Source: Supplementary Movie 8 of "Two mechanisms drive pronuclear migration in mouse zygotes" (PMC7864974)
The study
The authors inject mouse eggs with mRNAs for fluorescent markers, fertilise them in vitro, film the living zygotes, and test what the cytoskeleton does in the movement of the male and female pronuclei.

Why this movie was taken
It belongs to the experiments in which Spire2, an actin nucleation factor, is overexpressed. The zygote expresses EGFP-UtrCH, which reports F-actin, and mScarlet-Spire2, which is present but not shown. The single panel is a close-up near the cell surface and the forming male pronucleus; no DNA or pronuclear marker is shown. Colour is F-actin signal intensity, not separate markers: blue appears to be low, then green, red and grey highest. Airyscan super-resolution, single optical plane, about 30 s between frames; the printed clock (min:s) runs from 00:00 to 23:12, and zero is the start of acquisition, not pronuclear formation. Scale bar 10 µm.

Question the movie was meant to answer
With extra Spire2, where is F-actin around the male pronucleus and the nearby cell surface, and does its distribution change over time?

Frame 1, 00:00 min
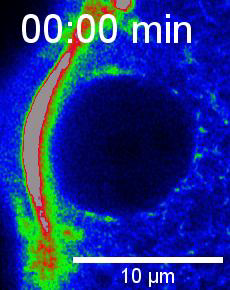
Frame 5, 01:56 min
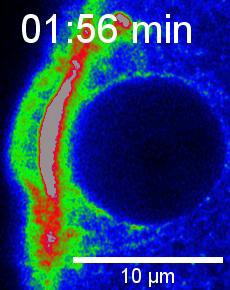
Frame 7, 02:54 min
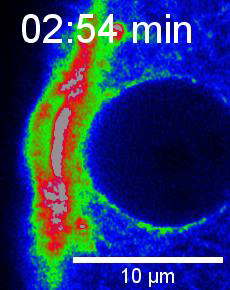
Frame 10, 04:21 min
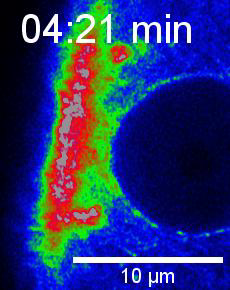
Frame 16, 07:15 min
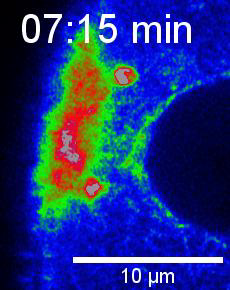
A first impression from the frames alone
The two shoulder bodies converge from the first frame, from about 15 to 6.6 µm apart, fastest while the cone flattens. Both bodies are already visible at 00:00. Their spacing along the surface falls to roughly 13 µm at 02:54, 11 µm at 04:21, 8.6 µm at 05:48, 7.5 µm at 07:15 and 6.6 µm at 09:11, and both sides contribute. The notes quantify only the part after 04:21. The closure therefore begins before the cortical layers merge, peaks at about 03:00–06:00 and then slows. Inference: a contracting ring at the cone base could drive the flattening, rather than being a later remnant of it.

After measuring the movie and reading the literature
Two actin bodies converge; ring already reported
In one mouse egg, two bright actin bodies at the base of the sperm-entry bulge move from about 16 to 7 µm apart in nine minutes, starting while the bulge flattens and continuing after it is flat; the paper already describes a ring shrinking at the bulge's base, and whether this closing causes the flattening was not tested.

When a sperm enters a mouse egg, the surface bulges over its DNA as a fertilization cone, then flattens as the male pronucleus moves inward. The first reader saw two bright F-actin bodies at the cone base draw together from the first frame and suggested that a contracting ring flattens the cone.

What is untested comes first. Cause needs a myosin marker or inhibitor, a cut ring, or en face imaging; none can be run on these files. Only the order of events could be tested, in 1 zygote, and it did not show closure leading.

The convergence is real in that zygote: 15.8 µm at 00:00, 13.3 at 02:54, 11.1 at 04:21, 8.9 at 05:48, 7.8 at 07:15 and 6.9 at 09:11. Both bodies contribute, 4.6 and 4.0 µm, and field drift cannot mimic it. It is rapid from 02:25 to 03:52 and again near 05:00. The actin patch keeps narrowing to 4.6 µm by the end.

The bulge is nearly gone by 03:52-04:21, with 49% of the closure done. Fixed-span measurements put the bulge's half-time at 1.9-3.1 min against 4.1 min for separation. That looks like a lag, but it depends on where closure is said to end: within the flattening window alone, separation reaches its midpoint at about 2.7 min (interpolated), level with the bulge. A wider span gave 2.9-4.0 min, the ridge measure rebounds later, and ridge curvature stayed high until frame 8. The fair statement is that closure accompanies flattening and outlasts it; no lead is seen, and driving is neither shown nor excluded.

Of four other movies opened, one (Movie 6) shows a shrinking ring, in Spire2: 23.8 µm at 0 min, 14.4 at 12, 9.1 at 18. There the ring may narrow between -3 and 0 min at unchanged cone height, which favours a driver, but that first point is unreliable and the cone is cropped. Converging F-actin bodies appear in neither of the two other F-actin movies: in Movie 7 similar bodies move apart and detach, and in Movie 13 they leave the field. So linking the bodies to the ring is inference.

The paper states that the Spire2 ring contracted and coalesced as the cone flattened and draws it in Figs 4b and 10; Fig. 5a shows stills matching this movie. Supplementary Fig. 4 was unavailable. Earlier work treats the cone as an abortive polar body. What remains new is the F-actin spacing curve of one overexpressing zygote.

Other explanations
(a) A contracting ring drives flattening: for, closure is already under way in the first frames and is rapid during 02:25-03:52; Movie 6 has a ring, and there its length fell from about 27 (uncertain) to 23.8 µm between -3 and 0 min while chord height stayed at 5.7-5.8 µm. Against, no lead in the main movie, no convergence in Movie 7, no myosin or force data. About 20%, untested. (b) The whole actin cap contracts or disassembles and carries bodies at its rim: for, the patch shrinks and dims. About 40%; overlaps with the best explanation and cannot be separated from a ring in one plane. (c) Bodies are independent actin-coated vesicles or blobs: for, they become hollow, and similar ones detach in Movies 7 and 13; against, here both move smoothly with the patch edges. About 15%. (d) Drift: excluded. Changing section level through a dome: not excluded, about 10%.

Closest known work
PMC7864974 (source; opened): same event, a Spire2 ring contracting at the base of the flattening cone. Left as new: only the F-actin body spacing in 1 zygote, and its order relative to flattening, which is not settled. PMC2746308 (passages opened): the cone as an abortive polar body, with maternal chromatin inducing an actin cap enclosed by a myosin II ring and sperm chromatin a similar structure; cones regress by pronuclear formation; no live ring closure in the passages read. PMC8404465 (passages opened): F-actin-rich cone in live zygotes; no ring closure in passages read. PMC4725770 (passages opened): F-actin/myosin II in pronuclear and spindle centring; no cone ring returned. PMC8448345 (queried): no match for fertilization cone.

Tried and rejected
Fixed-row ridge curvature: stayed near 0.03/µm until frame 8 (against early flattening), then erratic; not relied on. Chord-referenced bulge: biased because the bodies are the chord ends; redone at fixed span. Half-span 5.5 µm reaches the bodies late on; unreliable, gave 2.9-4.0 min. Ridge sagitta at fixed span rebounds after frame 13, so only the outer edge supports complete flattening. Half-time comparison as proof of lag: withdrawn, because it depends on the end frame. Movie 6: ring length at -3 min is 27.4 or 9.9 µm by threshold, and chord height used fixed rows while the early cone exceeds the frame, so it cannot order ring and cone. Movie 13: nocodazole cone straightens but its bodies leave the field; DMSO panel shows a polar-body furrow, not a cone (Fig. 5/6 legends).

